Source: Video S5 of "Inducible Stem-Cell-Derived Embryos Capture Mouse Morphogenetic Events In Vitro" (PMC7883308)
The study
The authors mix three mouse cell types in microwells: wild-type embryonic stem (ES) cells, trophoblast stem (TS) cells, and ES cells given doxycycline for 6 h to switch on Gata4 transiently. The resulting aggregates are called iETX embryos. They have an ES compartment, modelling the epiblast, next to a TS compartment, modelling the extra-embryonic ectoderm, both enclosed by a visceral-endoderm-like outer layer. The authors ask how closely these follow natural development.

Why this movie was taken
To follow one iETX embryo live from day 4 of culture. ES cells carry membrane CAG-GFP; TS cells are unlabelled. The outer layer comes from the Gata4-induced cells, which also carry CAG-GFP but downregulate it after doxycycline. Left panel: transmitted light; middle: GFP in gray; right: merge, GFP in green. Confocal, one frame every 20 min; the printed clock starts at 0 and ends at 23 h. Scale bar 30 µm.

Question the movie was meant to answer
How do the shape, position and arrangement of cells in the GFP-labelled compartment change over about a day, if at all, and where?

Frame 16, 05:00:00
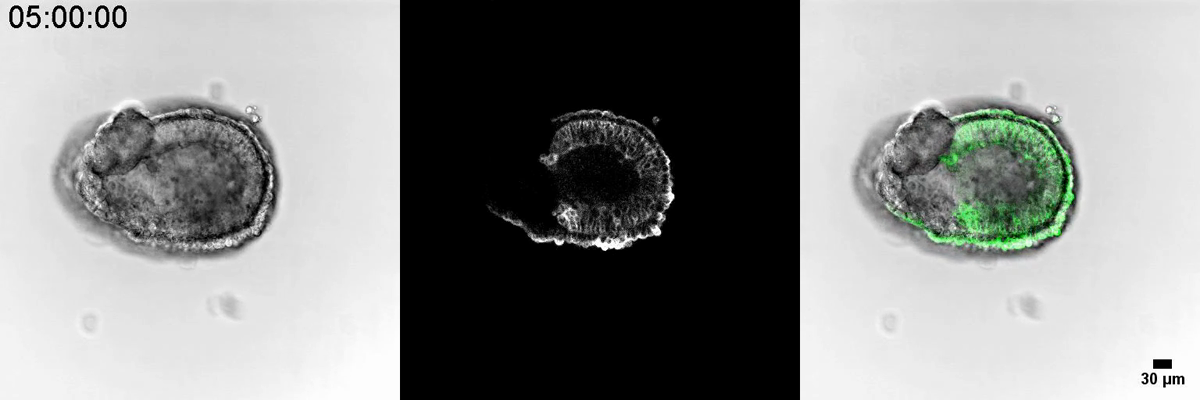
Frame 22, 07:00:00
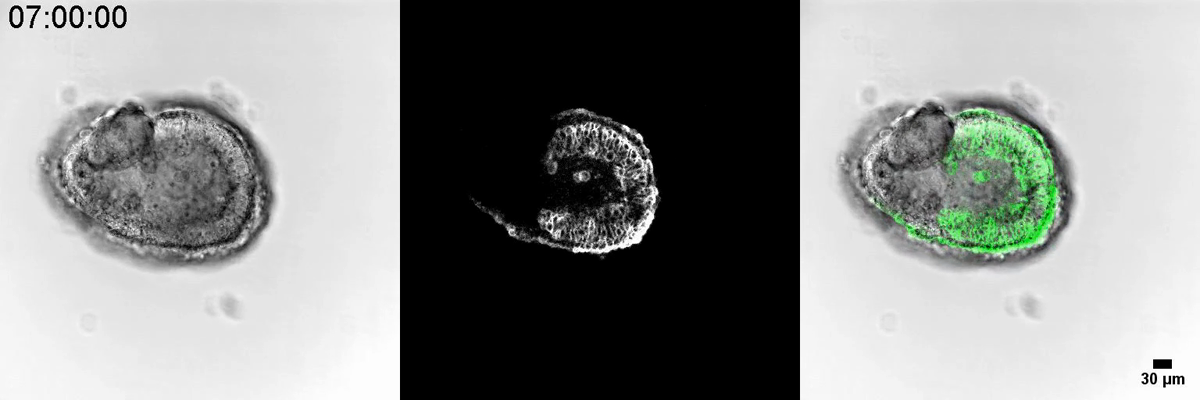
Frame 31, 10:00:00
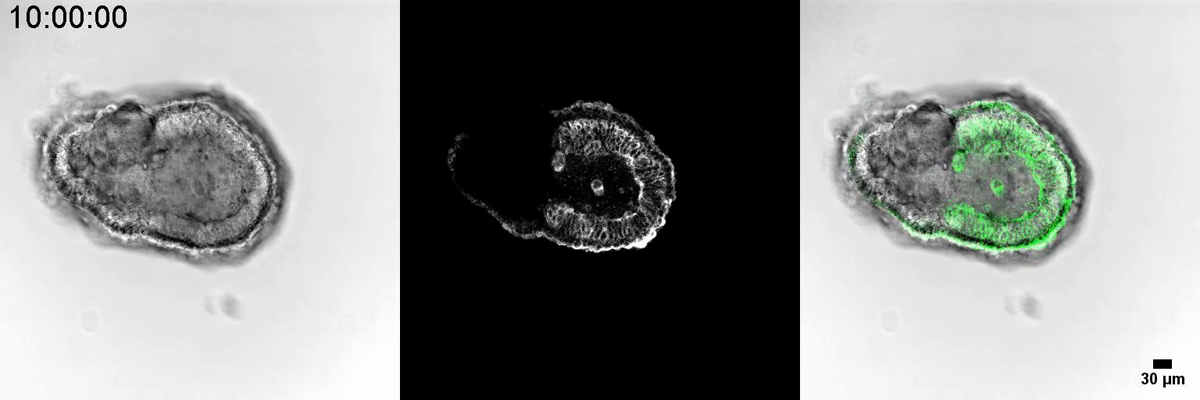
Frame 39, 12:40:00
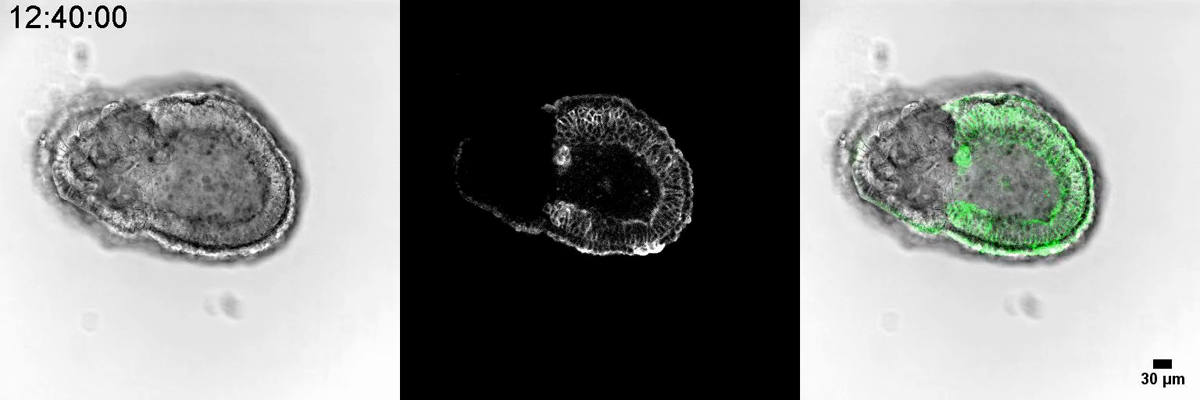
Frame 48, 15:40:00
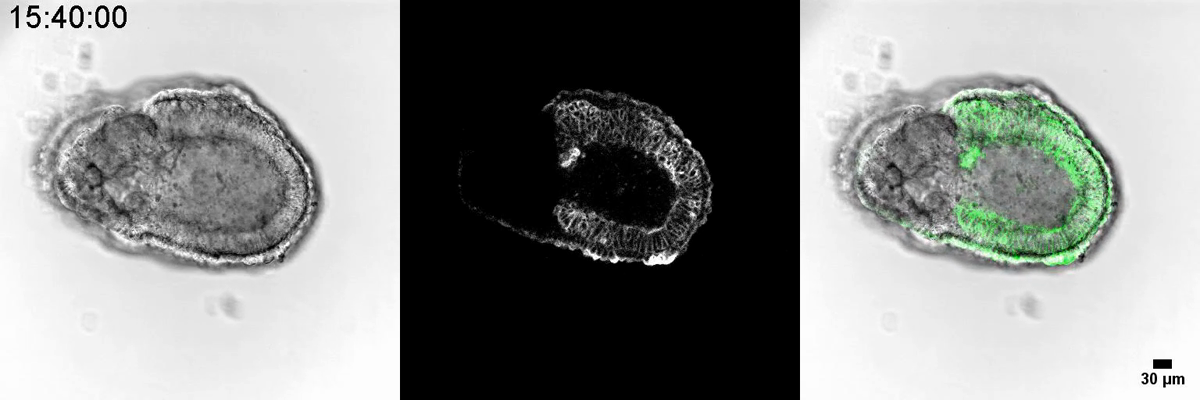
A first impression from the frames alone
A space opens under the outer layer on the future disordered side hours before rounded cells fill it. Seen: from about 05:00 the outer layer stands off the still-columnar flank as a separate thin line. By 10:00-11:00 it is raised into an angular tent, while it stays closer to the strand-side flank. Rounded cells enter this space only after about 13:20. Inference: detachment, matrix deposition or fluid might prepare a path before cells leave, reversing the simple idea that exiting cells push the layers apart. A tilted section could also widen a gap on one side.

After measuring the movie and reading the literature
Dark band is probably the outer cells themselves
The dark strip that seems to open under the embryo model's outer layer before cells move in is there from the start and, apart from a spell around 7 to 10 hours, is about as wide near the same end of the opposite side, so it is best read as the dimly labelled bodies of the outer cells and not an empty space.

What cannot be tested comes first. There is one embryo in one plane, without a live label for outer-cell membranes, nuclei or matrix, so the filling of the band is inferred.

A thin bright line runs outside the columnar ES epithelium, with a darker band between. The first reader took this for a space that opens only on the future gastrulating flank and prepares a path for exiting cells.

The band is real, but it does not begin at 05:00. It is visible at 0-4 h, measured 12 um at f12 and 9.6 um at 05:00, and only its contrast improved by then. It later widened to 17.6 um near 10:00 and narrowed to 11.2 um by 13:40. The angular contour is visible in both channels.

The claimed one-sidedness is partly right. Against the TS end of the strand side, the future disordered side was more than 3 um wider in 8 of 27 frames over f16-42, all between 06:40 and 10:00, where they make up 8 of 11. From 10:20 to 13:40 it was wider in 0 of 11 and equal in 10 of 11. The rest of the strand side could not be measured, because its bright outer membrane hides the band.

The likeliest reading is that the band is the bodies of the VE-like cells. These lose CAG-GFP after induction, so a visible outer surface and a dim interior are expected. Over the TS compartment, with no GFP epithelium to pull away from, the same bright line has a dim meshwork beneath it, 14-25 um deep in f26-42. Faint cross-walls divide the band, and fixed laminin images show tall VE cells outside an intact membrane. Against this, band GFP beats lumen GFP in 12 of 12 frames f31-42 but is lower in f20-29, when a cell and haze occupy the lumen; that test is weak.

The residue is the asymmetry at 06:40-10:00. Taller outer cells, an oblique cut after the plane change at f18, or a thin cleft could each produce it. Nothing shows fluid, matrix or detachment, so the prepared-path idea is unsupported, though a narrow cleft is not excluded.

The paper prints the band in Fig S5A without comment, reports cells entering at 13 h, and plots side thickness but not this width. The other four movies lack the label. Regional VE height differences are established in embryos; posterior loss of basement-membrane contact is reported inside the epiblast. The finding is mostly ordinary, and interest is low.

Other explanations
1. Matrix- or fluid-filled cleft before egress: about 0.12. For: asymmetry in 8 of 11 frames f21-31 and the angular contour. Against: present at 0-4 h, two sides equal again before 13 h, and the band narrows from 17.6 to 13.6 um by f39-40, before the rounded cells are reported. 
2. Tilt or focal change: likely contributor, under 0.1 alone. For: plane and pose changes at f7 and f18, excess begins shortly after f18, broad outer line at f26-33. Against: the band persists for hours in one place. Untestable without z. 
3. Egressed cells already in the band or in neighbouring planes: about 0.1. For: rounded profiles at the outer ES edge by f36-40; Fig 5F streak length leaves zero before 10 h. Against: sharp columnar border at f31-32. 
4. Better contrast explains the apparent start at 05:00, but not the later widening.

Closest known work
Nearest: PMC7883308 (source, opened): prints the same band in S5A and supplies its explanation, the dim CAG-GFP of VE-like cells; does not measure or discuss it. PMC4216468 (opened, passages): in embryos VE height varies by region, cuboidal over ExE, squamous over epiblast, columnar AVE, with a double basement membrane between VE and epiblast. Differs: no temporary heightening on the posterior side. PMC11373592 (opened, passages): posterior epiblast cells lose basement-membrane contact around E6-6.5 without needing its breakdown. Differs: within the epiblast, no space under the VE. PMC6450669 (not opened): mesoderm live imaging, a lead only. Left as new: only the 06:40-10:00 width asymmetry, in one embryo and one plane, cause untested.

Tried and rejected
Sector widths for lower mid, lower tip and tip: unusable, valley/peak often 0.6-1.0. Sector widths in f1-9 of the upper mid and tip sectors: the finder locked onto deeper minima, about 20-30 um. Transmitted-light texture SD as a cell-versus-fluid test: contaminated by edge contrast. Band-versus-lumen GFP as proof of contents: holds in f31-42, reversed in f20-29, so only weak support. TS-covering layer depth at f24-25: failed (0.0 um). My first statement that the excess was limited to 9:00-10:00 came from sampled frames; measuring every frame extended it to 06:40-10:00. Searches for a space under the VE before egress found none, weak evidence because matching is on titles and abstracts.

